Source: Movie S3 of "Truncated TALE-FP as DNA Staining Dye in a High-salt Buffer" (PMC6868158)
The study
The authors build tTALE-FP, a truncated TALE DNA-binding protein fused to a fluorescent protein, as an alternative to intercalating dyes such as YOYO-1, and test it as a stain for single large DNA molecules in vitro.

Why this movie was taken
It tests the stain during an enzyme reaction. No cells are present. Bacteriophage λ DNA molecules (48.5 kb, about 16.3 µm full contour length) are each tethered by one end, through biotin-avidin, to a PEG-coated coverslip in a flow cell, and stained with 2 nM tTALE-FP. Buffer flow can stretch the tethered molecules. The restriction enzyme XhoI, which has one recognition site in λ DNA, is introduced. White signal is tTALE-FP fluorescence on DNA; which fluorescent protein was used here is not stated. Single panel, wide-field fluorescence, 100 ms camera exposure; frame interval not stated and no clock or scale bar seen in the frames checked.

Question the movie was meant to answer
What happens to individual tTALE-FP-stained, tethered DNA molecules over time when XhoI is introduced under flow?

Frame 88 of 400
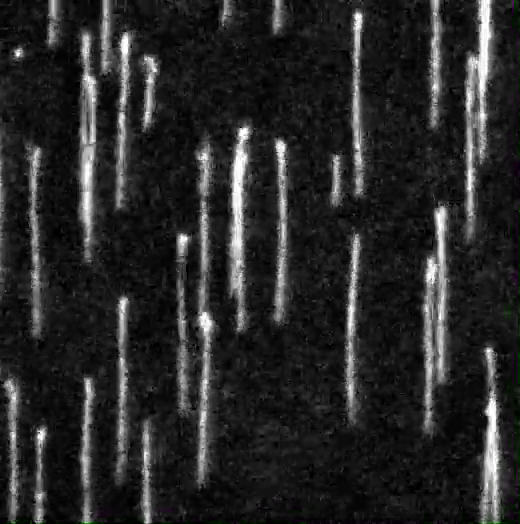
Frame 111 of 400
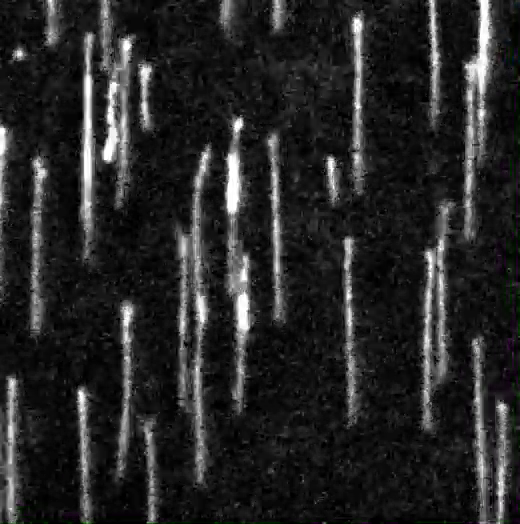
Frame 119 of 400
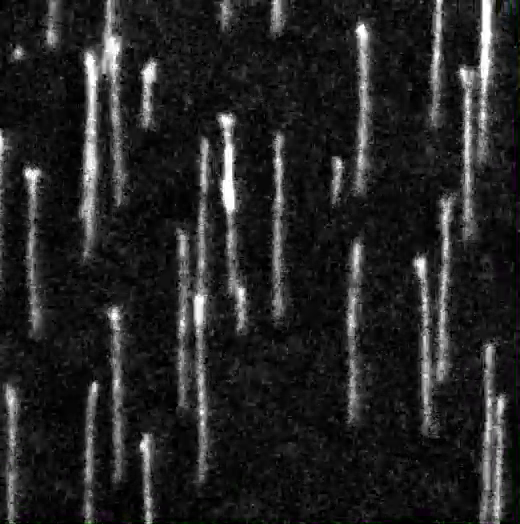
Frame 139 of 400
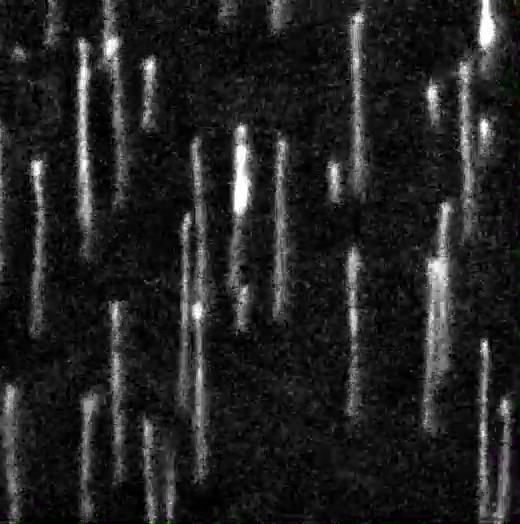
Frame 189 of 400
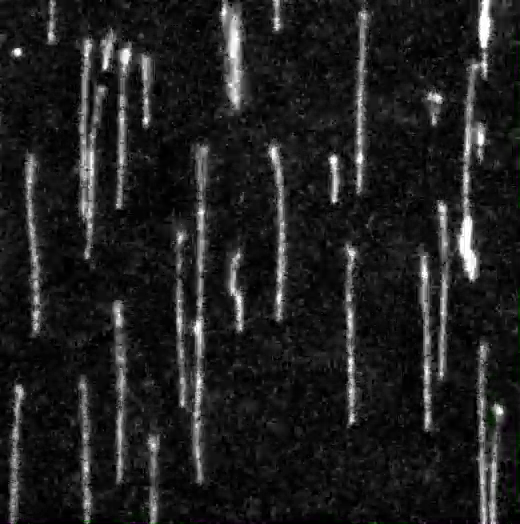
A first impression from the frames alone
A freed fragment seems to ride on a neighbouring chain for about 80 frames and leave only when that chain is cut. Seen: when the right member of the pair becomes a stub at 107, a dense bright segment appears on the downstream part of its neighbour. Its upstream edge stays sharp and at nearly the same place through 172, and it swings with the host. At 183 a side arm opens from it. By 189 the host's downstream part and the cargo are both gone, and a bright body lies directly downstream. The cargo covers less length than an extended 33.5 kb piece should, so it is probably folded. Inference: something holds two DNAs together against flow, either entanglement or protein bridging by tTALE-FP. The background does not mention bridging by the stain.

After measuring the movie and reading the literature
Cut DNA fragment stays pinned to neighbouring DNA
In one pair of overlapping flow-stretched DNA molecules, the piece freed when an enzyme cut one of them was not washed away but stayed folded at one fixed point on the other for 82 frames, and left in the frame in which that neighbour was cut too; a second pair looked similar and a third lost its fragment at once.

What holds the fragment is untested: no salt wash, concentration series or usable dye control exists in these movies. What is seen is one well-documented event, a similar second one, and a counterexample.

λ DNA molecules are tethered at their lower ends and stretched upward by flow. XhoI cuts each once, leaving a short stub and releasing a 33.5 kb piece. Two overlapping molecules lie in the centre. Between frames 106 and 107 the right one becomes a stub, and in the same frame a dense segment is present on the left one. Its upstream edge stays at y = 208.9 ± 1.5 px through frame 188. It sways with the chain beneath it (correlation 0.85, against 0.30 with a separate neighbour). In frame 189 the left molecule is cut; cargo and host vanish together and a bright body sits directly downstream. That argues strongly against a piece glued to the glass.

The intensity has steps: about three strand-equivalents next to the edge, then about two, then the host tip. The outer limit is near where the cut molecule's free end already lay. The simplest reading is a fragment held at an interior point, with two arms downstream. Several measurements do not fit neatly. The excess is 0.46 of a molecule rather than 0.69, though clipping lowers it; the inner arm looks too short; the region was slightly bright before the cut; and the host tip shows no stretch.

A loosely draped loop should slide, and this does not. The chains were separable at frames 74 and 77 and merged in most frames after 80, but gaps recur at 82-83, so when contact formed is only a hint. Protein contact and a tight tangle remain open.

In the same movie, a top-right pair is cut at 129 and its cargo stays at y~43 for about 270 frames, but its host is never cut, so the release test is missing. A left pair, cut at 240, loses its fragment at once. So 2 of 3 close pairs, and 2 of 11 cuts examined, retained a fragment; too few for a rate. None of four other movies shows a clear capture. One EcoRI chain has a compatible segment of unseen origin; other bright segments there and in the YOYO-1 movie are surface-held.

The paper describes fragments moving through the view, and Fig 7A shows stills before and after this episode, not during it. I found no report of it, though DNA-DNA bridging by proteins is known (abstracts). It is a modest, real finding: in a pair of overlapping tethers, fragment release can lag cutting.

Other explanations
1) Hairpin sliding freely over the host: <10%. Drag on unequal arms should pull it through or along the chain, but the edge moves only ~2 px.
2) Third, surface-tethered short DNA: <3% for the central pair (appears with the cut, swings with the host, vanishes with the host's cut); ~15% for the top-right pair. It does explain bright segments in S5 x289 and YOYO-1 S4 x222, which stay after the chain disappears.
3) Capture of an unrelated passing fragment: ~5%. Fragments pass at 84, 108, 109 and 111, but the cargo is already present at 107.
4) Overlap of two intact chains or a display effect: excluded; stub and bare host are visible below the cargo.
5) End pairing through cos or XhoI overhangs: <5%. The junction is at mid-chain and an outer arm reaches the old free-end position.
6) Protein bridge versus entanglement: not separable here.

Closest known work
Nearest paper opened: PMC4705684 (keyword search only), an earlier FP-DBP stain for large DNA; same kind of stain, no hits on bridging, aggregation or entanglement. PMC13398501 (opened, keyword search only): review of flow-stretch assays; returned passages do not discuss fragments held by a neighbour.
Abstract only, not opened: PMC6881171, cohesin holds two DNAs together as permanent or reversible bridges (same: two DNAs joined under tension; differs: a dedicated tethering protein, controlled DNAs). PMC7373190, Cren7/Sul7d bend and bridge tethered λ DNA (same: protein-coated tethered λ; differs: compaction of one chain). PMC9412447, 21 FP-DBP stains.
Left as new: a restriction fragment kept on a neighbouring tether until that tether is cut, with this stain. Seven searches found no such report, in an open-access subset matched on titles and abstracts only.

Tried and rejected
Exact mass match to 69% of a molecule: blocked by 8-bit saturation, and the measured value is lower. Global background subtraction gave negative totals, replaced by local background. Host stretching by cargo drag: not seen, host tip unchanged. A pinch point at y~209 before frame 79: not found. S5 x289 and S4 x222 as repeats: rejected as surface-held. Automatic cut-frame finder was off by several frames, replaced by kymographs. YOYO-1 as negative control: not usable.

